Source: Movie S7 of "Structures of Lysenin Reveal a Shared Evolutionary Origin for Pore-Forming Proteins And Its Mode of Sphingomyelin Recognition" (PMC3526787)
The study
The authors study the structure of lysenin, a protein from Eisenia fetida that interacts with the membrane lipid sphingomyelin, and test altered versions of it in lipid-binding assays and on living cells.

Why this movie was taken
It is one of a set comparing wild-type lysenin with variants. Here live Jurkat cells in HBS buffer at 37°C receive the double mutant Tyr24Ala Tyr26Ala (two tyrosines replaced by alanine), about 1 min into the time-lapse; the matching figure gives about 1 µg/ml for the wild type. Red is CellMask PM Orange, a cell membrane marker. Green is SYTOX Green, a nucleic acid dye that cannot cross an intact membrane; red and green together look yellow. Grey is transmitted light (DIC). Single-panel confocal view, 63x objective. The methods give one scan every 13 s and the text about 65 min in total; this file has only 39 frames, so the interval between them is uncertain. No clock or scale bar.

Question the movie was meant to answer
Does this lysenin variant make the cells permeable to the dye, and if so when and in how many cells?

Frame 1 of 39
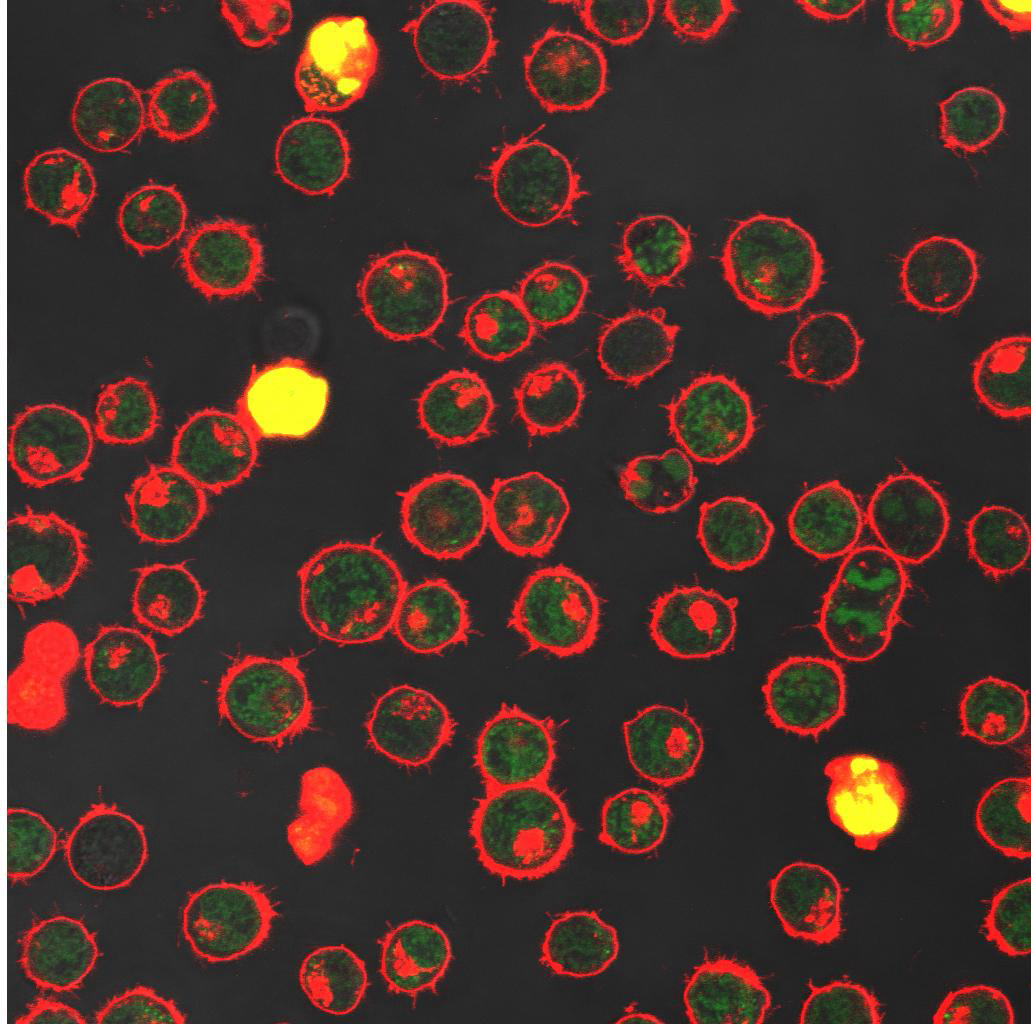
These are Jurkat cells, a human T-cell leukaemia line that grows in suspension. Each is enclosed by a plasma membrane whose outer leaflet is rich in sphingomyelin. In other work, wild-type lysenin binds this lipid, assembles into ring-shaped oligomers and inserts a β-barrel pore wide enough for ions and small molecules. SYTOX Green should then enter and light up on nucleic acid. The experiment asks whether replacing tyrosines 24 and 26 with alanine blocks that sequence. Uptake alone cannot say which step fails, binding, assembly or insertion.

This first frame should precede toxin addition, so it sets the baseline. Nearly all the cells have intact barriers: CellMask outlines continuous, rounded membranes bearing microvilli and fine projections, and the interiors hold only a faint SYTOX-channel signal, probably trace dye or autofluorescence. Many cells also carry CellMask in a cluster at one side, probably membrane endocytosed into a recycling compartment near the centrosome. One elongated cell with two separate signal bands is probably in late division, a sign of a growing culture.

A few cells are already permeable, with saturated SYTOX, and two shrunken bodies are flooded with CellMask, probably dead cells or remnants. None of these should be counted as toxin victims.

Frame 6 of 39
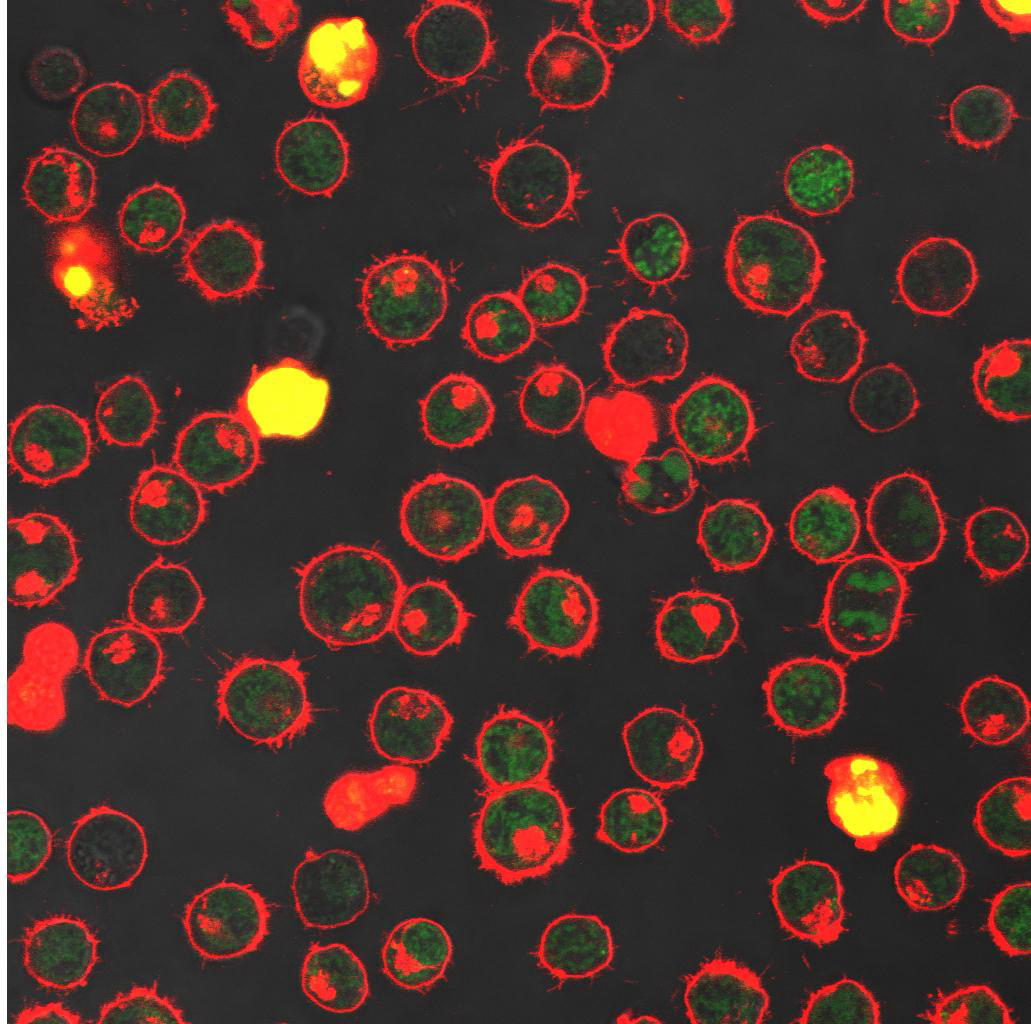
The Jurkat cells are still keeping SYTOX Green out. No cell followed from the first frame switches from faint to saturated signal, and their CellMask outlines stay closed, with projections and no swelling or blebbing. That is compatible with an inactive mutant, but it is early: toxin is due about 1 min in, and with the frame interval uncertain, exposure may have only just begun. The faint signal in ordinary nuclei falls by about a quarter, probably bleaching. Two cells with abnormal chromatin go the other way: an isolated cell with a speckled nucleus and a small cell with compact globules both brighten by about a third, probably early dying cells that already leak a little.

The new bright objects are arrivals. A CellMask-flooded body and a fragmented, SYTOX-positive corpse come into the plane already damaged, along with several intact cells, probably settling from suspension, perhaps stirred up by the addition. They should not be scored as killing.

The dividing cell still has two separate bands, no wider apart and without a visible furrow, and it has become shorter rather than longer, so division has not visibly advanced. If those bands are anaphase chromosomes, the faint signal there favours trace dye on DNA over autofluorescence. Internal CellMask clusters shift shape slightly, consistent with continuing membrane traffic.

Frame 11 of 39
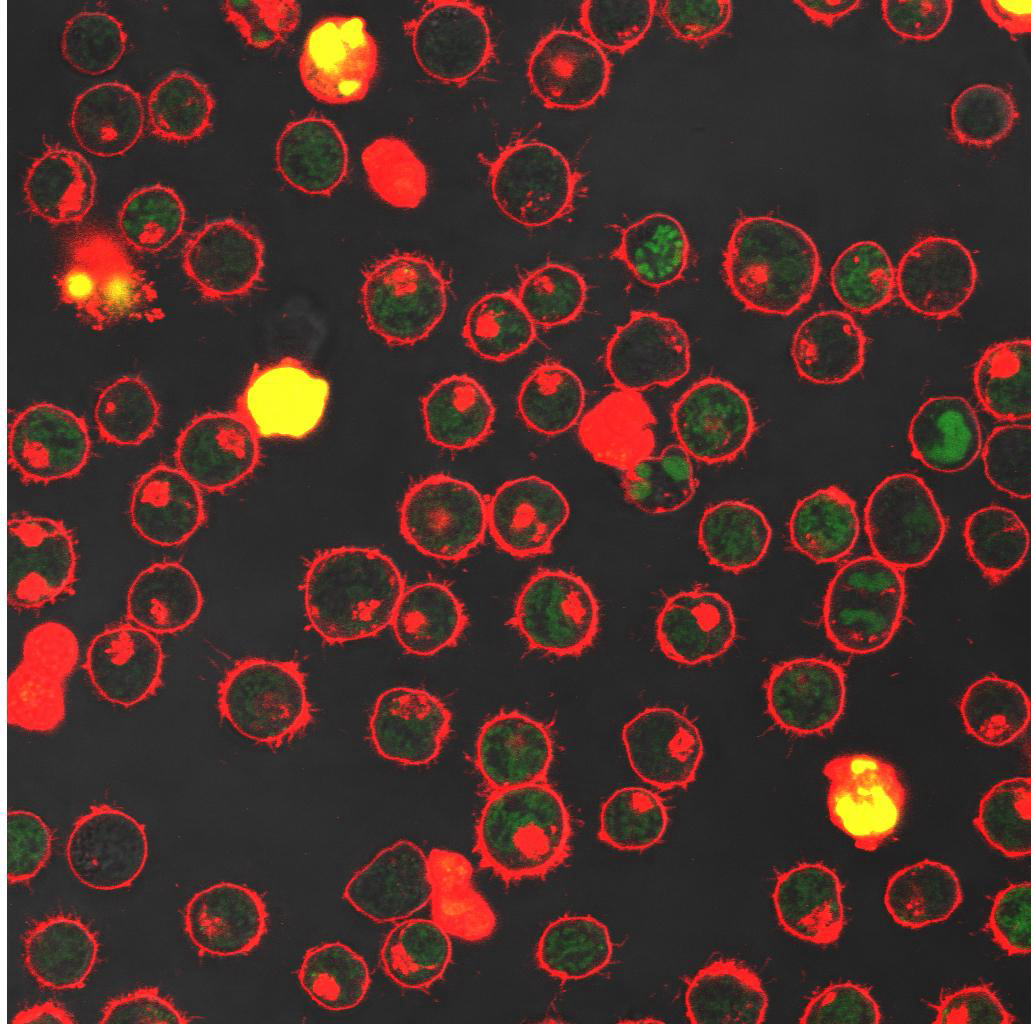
The Jurkat cells still hold their barrier against SYTOX Green, now probably at least a minute into exposure if scans are 13 s apart. Ordinary nuclei in cells that stayed in place continue to lose their faint signal, while membranes, microvilli and cell width look unchanged. This argues against rapid permeabilisation but does not exclude a delayed effect.

SYTOX gain is confined to the two cells with abnormal chromatin. The isolated cell with the speckled nucleus and the small cell with compact globules keep brightening, gradually rather than in one step, as expected for dying cells with slowly failing membranes.

The cell with a brighter, kidney-shaped nucleus drifted in already stained and does not saturate as it moves. It may be mildly leaky, but its earlier state is unknown. A different speckled cell, which settled among neighbours, dims to about a third of its signal, opposite to dye entry and probably due to bleaching or a changed optical section.

One loosely attached cell ruffles and becomes angular while excluding SYTOX, probably through cortical actin remodelling. A drifting CellMask-flooded body comes to rest against it; another has arrived. Their lack of SYTOX suggests remnants with little accessible DNA.

The presumed dividing cell's bands remain equally separated without a furrow, so the interval is short or division has stalled.

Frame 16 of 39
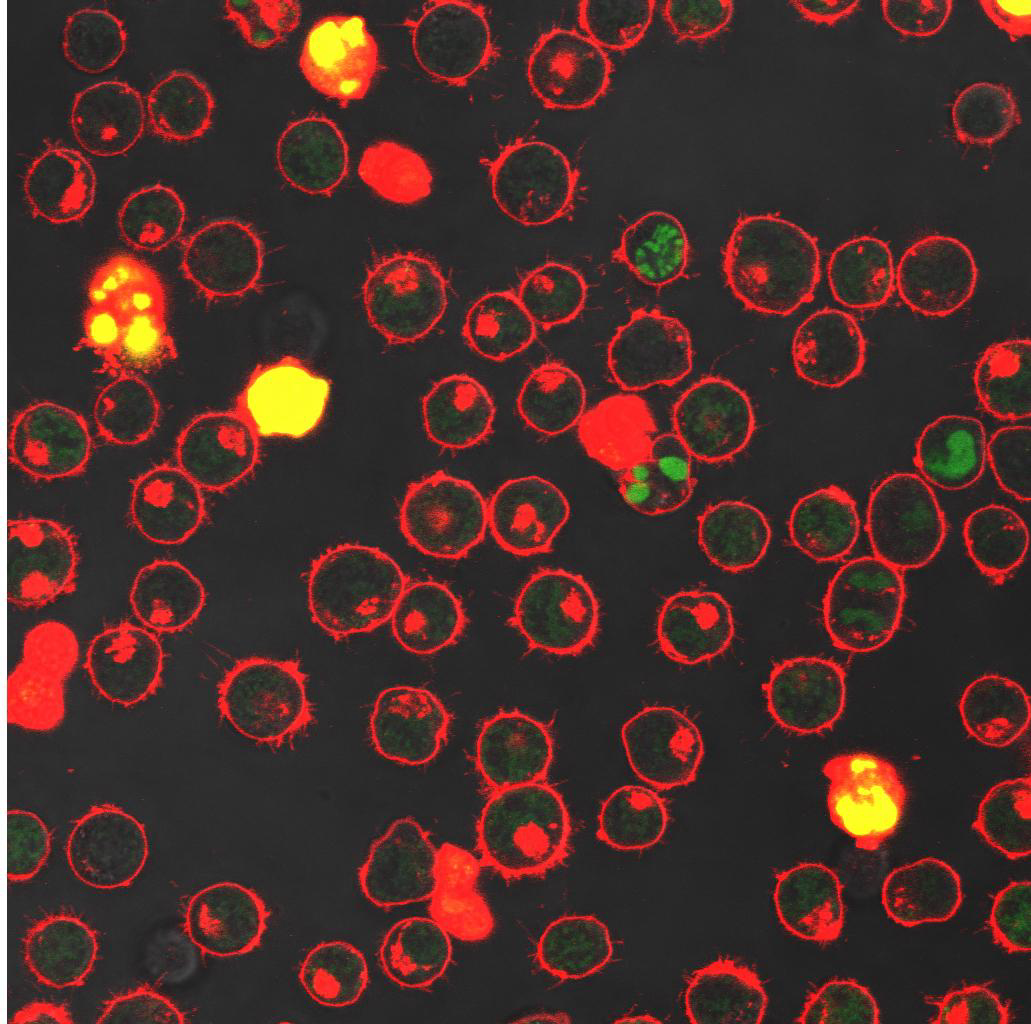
The intact Jurkat cells still exclude SYTOX Green, so the mutant has not opened dye-sized pores across the population. At 13 s per scan they have had only about two minutes of exposure, and longer if frames were skipped. Their faint interior signal falls by about a third, opposite to dye entry and probably bleaching, while cell width, CellMask outlines and microvilli persist.

Dye gain is confined to cells already abnormal. The small cell against the CellMask-flooded body brightens strongly, its compact globules roughly doubling in signal, probably an apoptotic cell with fragmented chromatin whose membrane is starting to leak. The isolated speckled nucleus gains only about a tenth. Slow leakage fits, but mutant action on weakened membranes cannot be excluded. The kidney-shaped nucleus stays nearly steady, so it shows no clear entry. The fragmented corpse abruptly shows more SYTOX-positive globules, probably because it turned or settled into the plane.

The angular cell keeps reshaping its surface without staining, so its cortex is probably active. The presumed dividing cell still lacks a furrow.

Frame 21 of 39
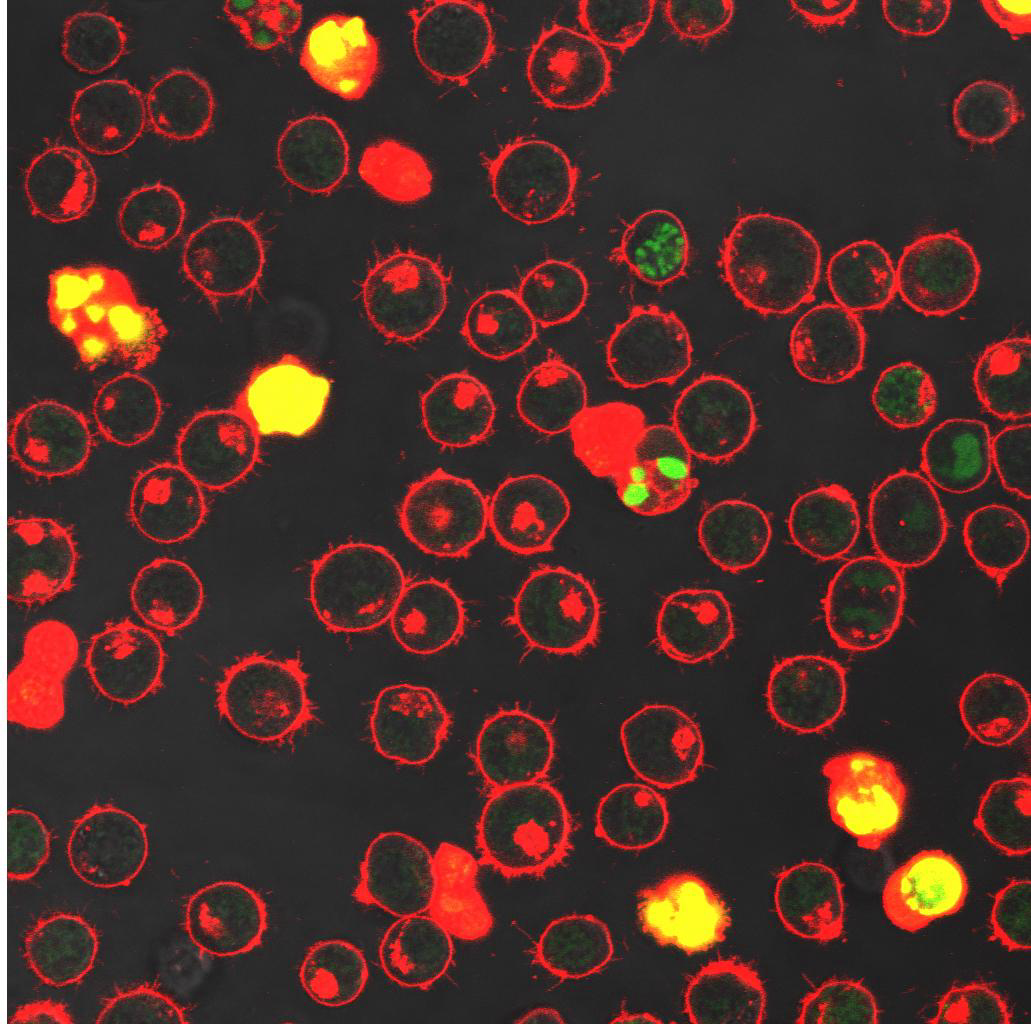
One settled Jurkat cell has lost its barrier, the first clear conversion in place. It lies near a SYTOX-positive corpse and had been changing shape since it settled, while still excluding dye. Within one scan, SYTOX Green fills most of its nucleus and CellMask floods its interior, probably because both dyes now reach sites inside a torn or heavily permeabilised membrane. The stained body keeps the cell's place and outline, so it is not a corpse settling over it. Residual mutant activity could explain this, but so could spontaneous death, and nearly all its neighbours still exclude dye with microvilli intact. About a third of the intact cells are now slightly wider than before, a possible first sign of swelling.

Two other stained objects are arrivals: a saturated corpse, and a small speckled cell that settled in already stained and then dims. The kidney-shaped nucleus also dims, by about a third, so it is not progressively leaking. The apoptotic cell's globules brighten scan by scan while CellMask spreads inside it, consistent with a failing membrane. The angular cell rounds up without staining, and the presumed dividing cell still lacks a furrow.

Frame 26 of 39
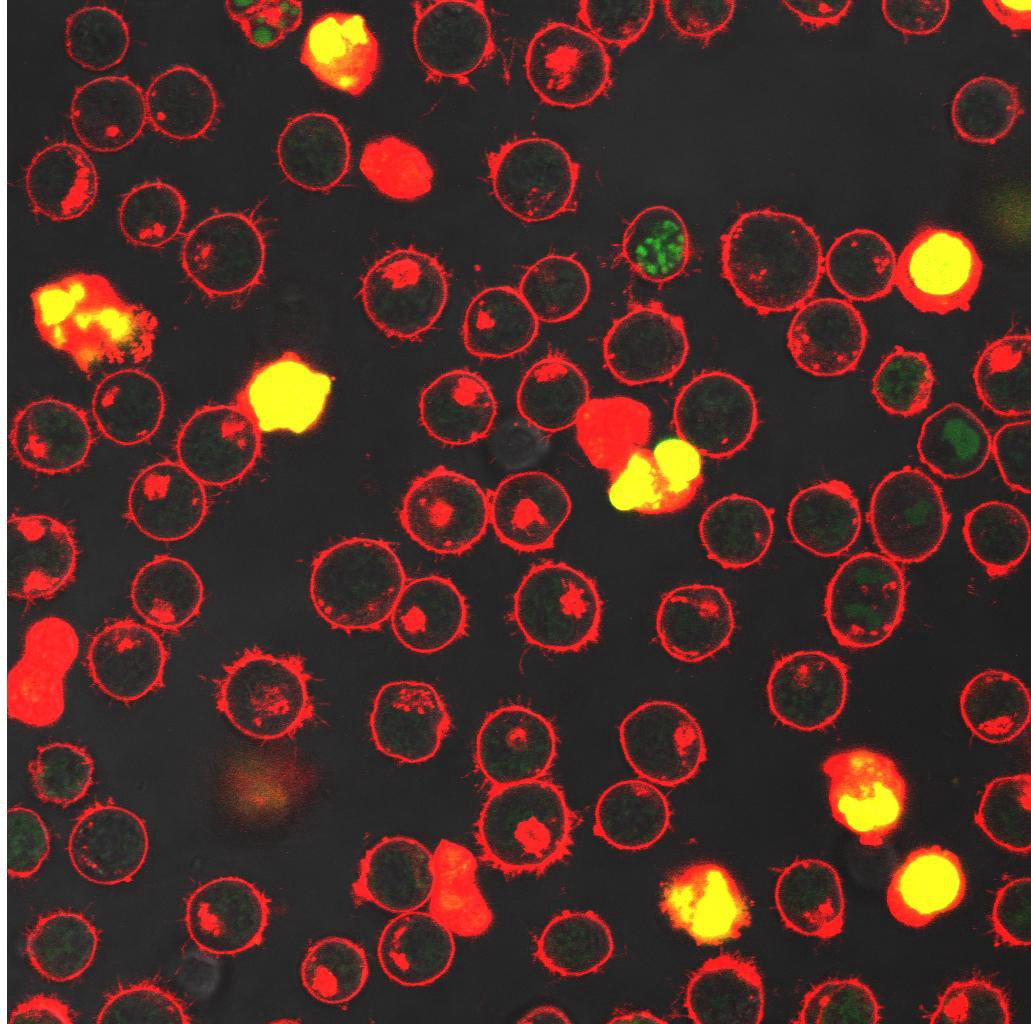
A second settled Jurkat cell has lost its barrier, and the apoptotic cell's leak has become complete. The new victim, a round cell at the end of a touching row, showed only a slight CellMask haze and faint nuclear signal beforehand. Then, in one scan, CellMask floods its cytoplasm and SYTOX Green fills its nucleus, saturating by the next. The earlier convert's nucleus likewise went from partly filled to saturated in the following scan. Such a steep rise suggests abrupt membrane failure more than slow seepage. Both nuclei stay large and round, unlike the apoptotic cell's fragmented chromatin, so primary lysis is likelier than late apoptosis.

The dye-excluding cells are meanwhile widening: about half are now more than 3% wider in radius than at frame 11, while stained corpses in place are not. Ions may already be entering through lesions too few or too small to admit SYTOX, drawing in water, though spreading on the glass could contribute.

Two isolated conversions make residual mutant activity more plausible, but spontaneous or imaging-induced death could look the same. The victim's touching neighbour, like most cells, still excludes SYTOX, so contact has not yet passed the damage on. A newly settled cell is also intact, and the presumed dividing cell still lacks a furrow.

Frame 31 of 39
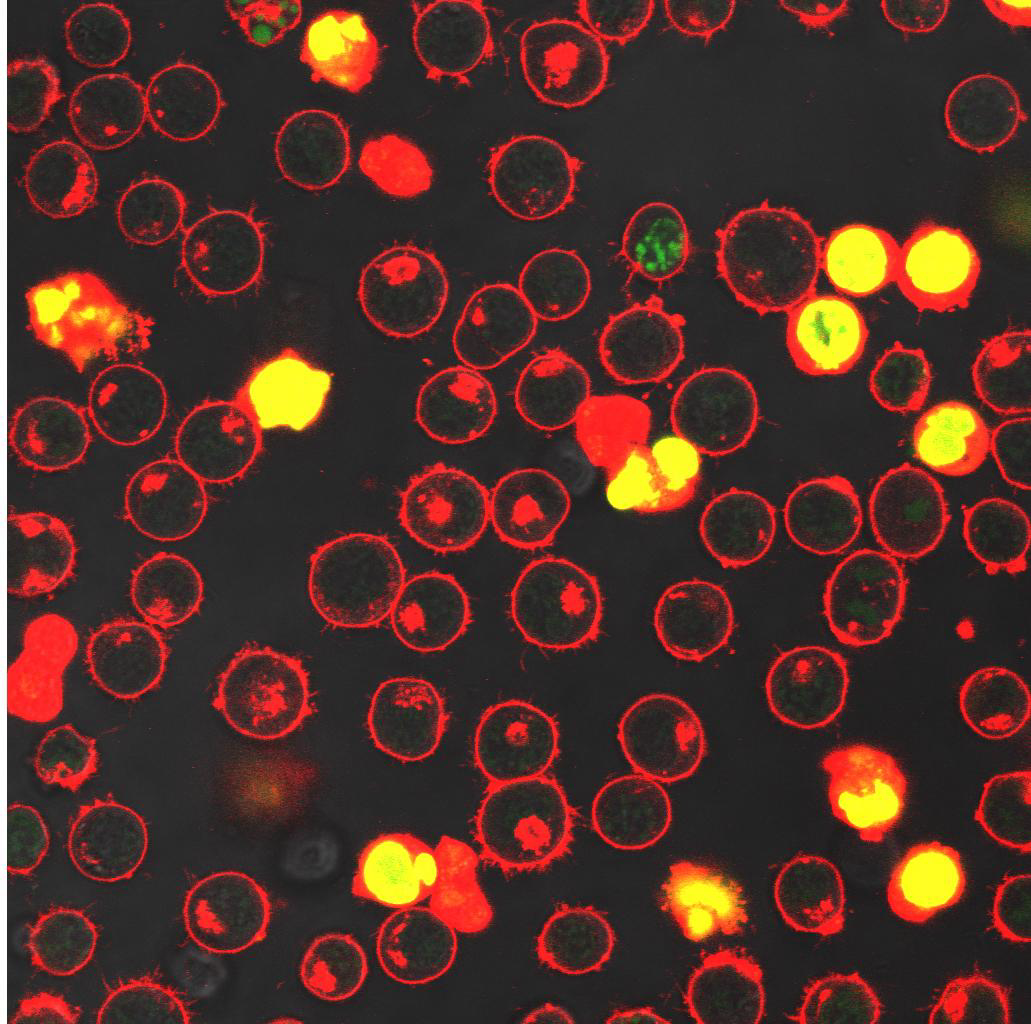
Barrier failure is accelerating: four more settled Jurkat cells become permeable within four scans, after only two conversions before. The cell below the touching row goes first, then the row's middle cell, then the formerly angular cell beside the CellMask-flooded body, and finally the cell with the kidney-shaped nucleus. Each changes abruptly, with CellMask flooding the cytoplasm as SYTOX Green fills the nucleus. Dark patches, probably nucleoli or dye-poor regions, remain at first and mostly fade. The kidney-shaped nucleus was still fading until its sudden rise, so its earlier stain was not a progressive leak.

The cells that still exclude SYTOX keep widening, to a median of about 6% in radius above frame 11, and their microvilli are becoming sparser. Osmotic swelling fits, because it would take up folded membrane before dye can enter.

Delayed, all-or-none conversion on this background makes residual mutant activity more plausible, perhaps as pores slowly accumulate until the membrane fails, though spontaneous or light-induced death remains possible. The row's middle cell touches the earlier casualty, but the cell below failed before it without touching that casualty, the large cell at the row's other end is intact, and two victims lie elsewhere. Contact alone therefore does not explain who fails.

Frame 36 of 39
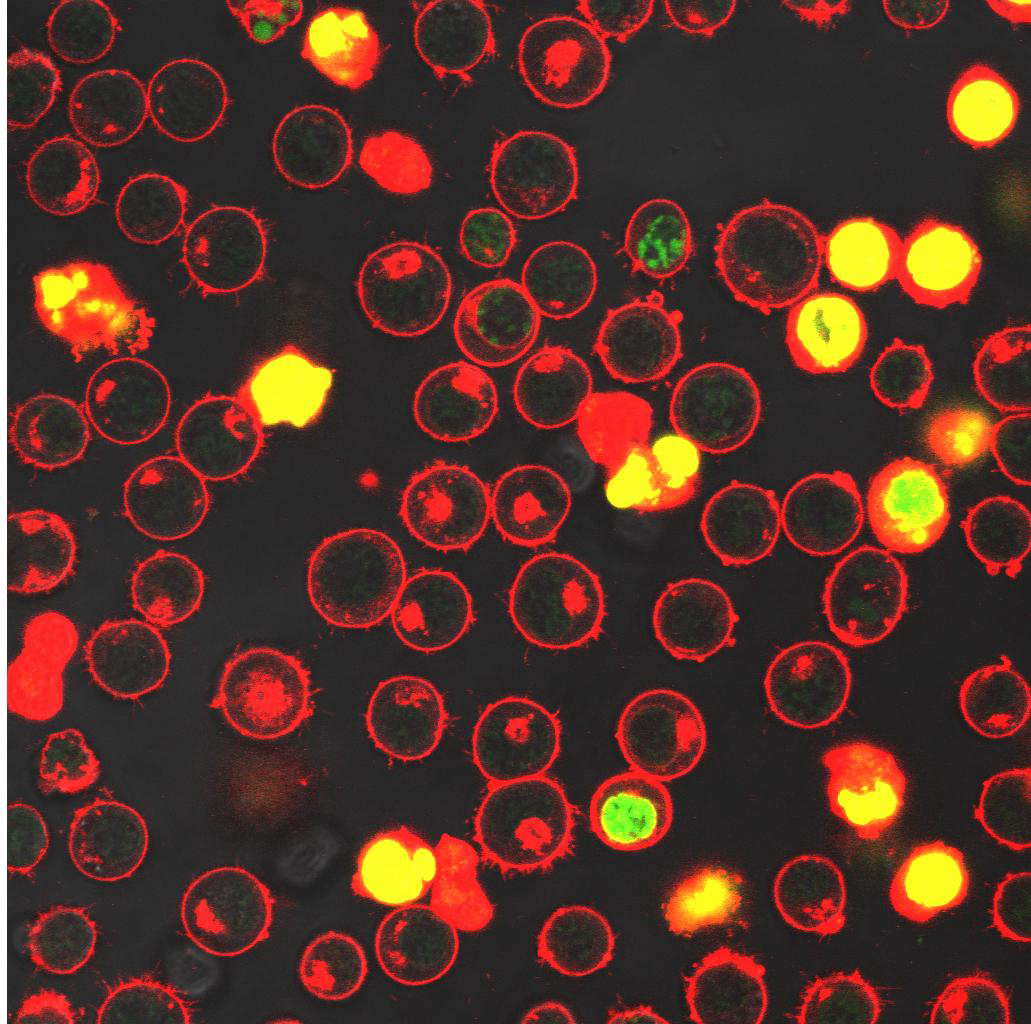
More settled Jurkat cells are failing, and nearly all the rest are on a path of swelling. An isolated cell converts first: SYTOX Green enters its nucleus in one scan, leaving dark patches, and saturates it within two more. Two more convert together in the current scan: the cell touching the presumed dividing cell, and the lower cell of a touching pair. In the latter the nucleus is bright while CellMask only lightly stains the cytoplasm, so SYTOX can outpace CellMask flooding. The isolated victim shows that contact is not required.

A central cell gains weak nuclear SYTOX as CellMask reveals an inner rim, probably the nuclear envelope now reached by dye, so it is probably starting to leak.

About two thirds of the dye-excluding cells are now clearly wider, by a median of 9% in radius since frame 11, with fewer microvilli. Two of this interval's victims had widened by roughly a fifth or more beforehand. Corpses and remnants in the same plane have not widened, so a focus shift is a poor explanation; ion entry and osmotic swelling fit better.

The kidney-nucleus victim has blurred out of plane, not recovered. About nine conversions, preceded by swelling, fit weak, delayed mutant activity, but without an untreated control, background death remains possible.

